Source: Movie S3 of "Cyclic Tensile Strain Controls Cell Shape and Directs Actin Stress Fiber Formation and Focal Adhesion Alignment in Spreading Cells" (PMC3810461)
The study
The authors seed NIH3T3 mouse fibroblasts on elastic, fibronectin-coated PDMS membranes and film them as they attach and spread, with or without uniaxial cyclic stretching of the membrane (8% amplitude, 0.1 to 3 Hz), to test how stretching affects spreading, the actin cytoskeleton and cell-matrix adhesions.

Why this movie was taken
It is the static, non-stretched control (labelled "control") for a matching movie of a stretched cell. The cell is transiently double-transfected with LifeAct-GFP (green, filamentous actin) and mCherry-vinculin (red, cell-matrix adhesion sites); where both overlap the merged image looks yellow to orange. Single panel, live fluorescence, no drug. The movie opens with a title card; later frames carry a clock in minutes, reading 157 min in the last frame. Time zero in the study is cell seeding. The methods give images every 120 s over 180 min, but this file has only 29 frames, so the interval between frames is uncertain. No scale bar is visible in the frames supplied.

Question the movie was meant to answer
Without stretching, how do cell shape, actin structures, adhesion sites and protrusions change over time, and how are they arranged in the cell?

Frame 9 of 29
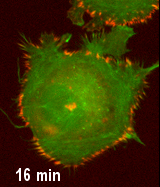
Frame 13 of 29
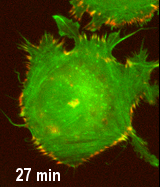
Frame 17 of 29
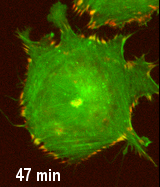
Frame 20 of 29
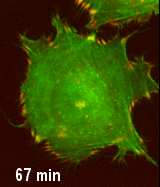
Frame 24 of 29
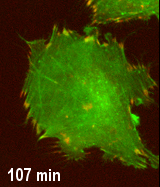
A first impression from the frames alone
The interior fibre axis turns from one diagonal to nearly the opposite one. Before the late bundles, a faint parallel array runs from lower left to upper right below the nucleus at about 10-22 min. It looks shallower at 27-47 min. By 127-157 min the distinct bundles run from upper left to lower right. So interior order existed early on a different axis, and the notes treat it as essentially late. Inference: either one array slowly rotated, as chiral actin systems in other fibroblasts can, or it was dismantled and replaced as adhesions on the margin changed. Angles are judged by eye.

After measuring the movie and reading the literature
Actin fibres in one cell switch diagonal
In one unstretched spreading mouse fibroblast, weak early actin fibres near the nucleus favour one diagonal and stronger fibres two hours later favour another, and the few fibres that can be followed suggest new fibres rather than a turning set.

The limits come first. This is one cell, in widefield, with 10 min between frames after 57 min. No actin is marked and there is no second static movie. Rotation, focal layer and generality therefore cannot be settled.

What is seen is a change in the preferred direction of interior actin. At 12-20 min faint fibres beside and below the nucleus favour lower left to upper right; four of six frames (f6-f11) beat a block-rotation null. The order is weak and broad, and only one of three early fibres stands out from random positions, for two frames. At 127-157 min the axis is upper left to lower right in all four frames of the central window. The mean shift is 33-52 degrees, positive in all four windows; the histogram peaks differ by 75 degrees. "Nearly opposite" overstates the mean. The course is not clean: the early sign returns at 67 min, and the following unordered stretch may only reflect a weak detector.

Replacement is the better reading, at about 70%. Two of six late bundles can be followed above chance, and both keep their angle, -18 to -30 degrees, while visible. One ends at an inner vinculin spot that stays within a pixel for 30 min while the cell body slides past it. It lies in a different place from the early fibres, and the cell's landmarks do not turn. The other four bundles could not be followed, so slow rotation of fainter fibres is not excluded. Disassembly of the early fibres and growth from adhesions are inferred.

With the neighbour cut away, the cell's long axis settles at -36 to -45 degrees by 67-77 min, before the late array is detected. The late fibres thus come after elongation and share its sign. That is order in time in one cell, not cause.

Chiral swirling fits poorly, since in fibroblasts it carries the nucleus round, counter-clockwise. A drifting mean proves nothing by itself: the stretched cell also drifts, where the authors describe disassembly and de novo formation.

The paper prints this cell in Figure S3A and calls its fibres random; its control averages are near zero. Figures S1, S4 and 4 show no control actin. Thin, dynamic fibres forming under the nucleus, apart from thick ones, are known. What remains new is one measured switch of axis in one cell: ordinary turnover, of modest interest.

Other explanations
1. Rotation of one array, chiral or not (about 12%). For: the window mean falls from + to about 0 to -. Against: the two traceable late bundles hold their angle and body landmarks do not turn. Fibroblast swirling on islands is counter-clockwise with the nucleus; the shortest turn here is clockwise as displayed, but image handedness is not established. A drifting mean is no proof: S2 drifts -15 to -88 deg in its upper window where the authors describe mainly disassembly and de novo formation. Not excluded: rotation during the 10-min gaps among fibres too faint to trace.
2. Two layers, both present but imaged at different focus (may add to replacement; about 25% as a contributor). The early fibres sit in the thick perinuclear region; the late bundle has a vinculin tip. Widefield, no z.
3. Early axis mostly noise or edge leakage (about 15%, raised after the single-fibre null). For: low R, 1 of 3 fibres, cap leakage. Against: 4 of 6 frames pass, all four window choices give an early-late difference, and faint interior fibres are visible in Figure S3A.
4. Late axis follows cell elongation (compatible with replacement): supported in order of time by; cause untested.

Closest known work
Nearest opened: PMC7877910 (passages). Thin, dynamic stress fibres form de novo from the ventral cortex, mainly under the nucleus, at varied orientations, distinct from thick ventral fibres; LifeAct plus vinculin, including mouse embryonic fibroblasts. Same: short-lived perinuclear fibres beside another fibre class. Differs: migrating cells, TIRF; no axis switch in the passages read. Left as new: only a measured early-late axis difference in one freely spreading static cell.
PMC6432717 (passages): confined fibroblasts go circular, radial, chiral, linear; sparse early ventral fibres noted. Differs: human cells, islands, hours, swirl with nuclear rotation, which is not seen here.
PMC4714978 (passages): ventral fibres arise from arcs and dorsal fibres; untensed parts are disassembled. Same: turnover. Differs: no axis switch in the passages read.
PMC3810461 (source, read in large part): checks.
PMC9922260, PMC12387757: abstract openings only, not opened.

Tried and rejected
First bundle scan had no null, and its tip search was confined to 5 px; superseded by a check, which weakened the early fibre and kept the late bundle and tip. First outline merged the neighbour; redone with the neighbour cut. Windows above and right of the spot: dominated by puncta and edge arcs. Injection control: poor recovery, reported as a limit. Vinculin at early fibre ends: no clear adhesion, only a diffuse blob. Early shape axis (+15 to +53 at 14-22 min) not used: aspect 1.02-1.13 is nearly round. S2 as a repeat: rejected, stretch imposes the axis.

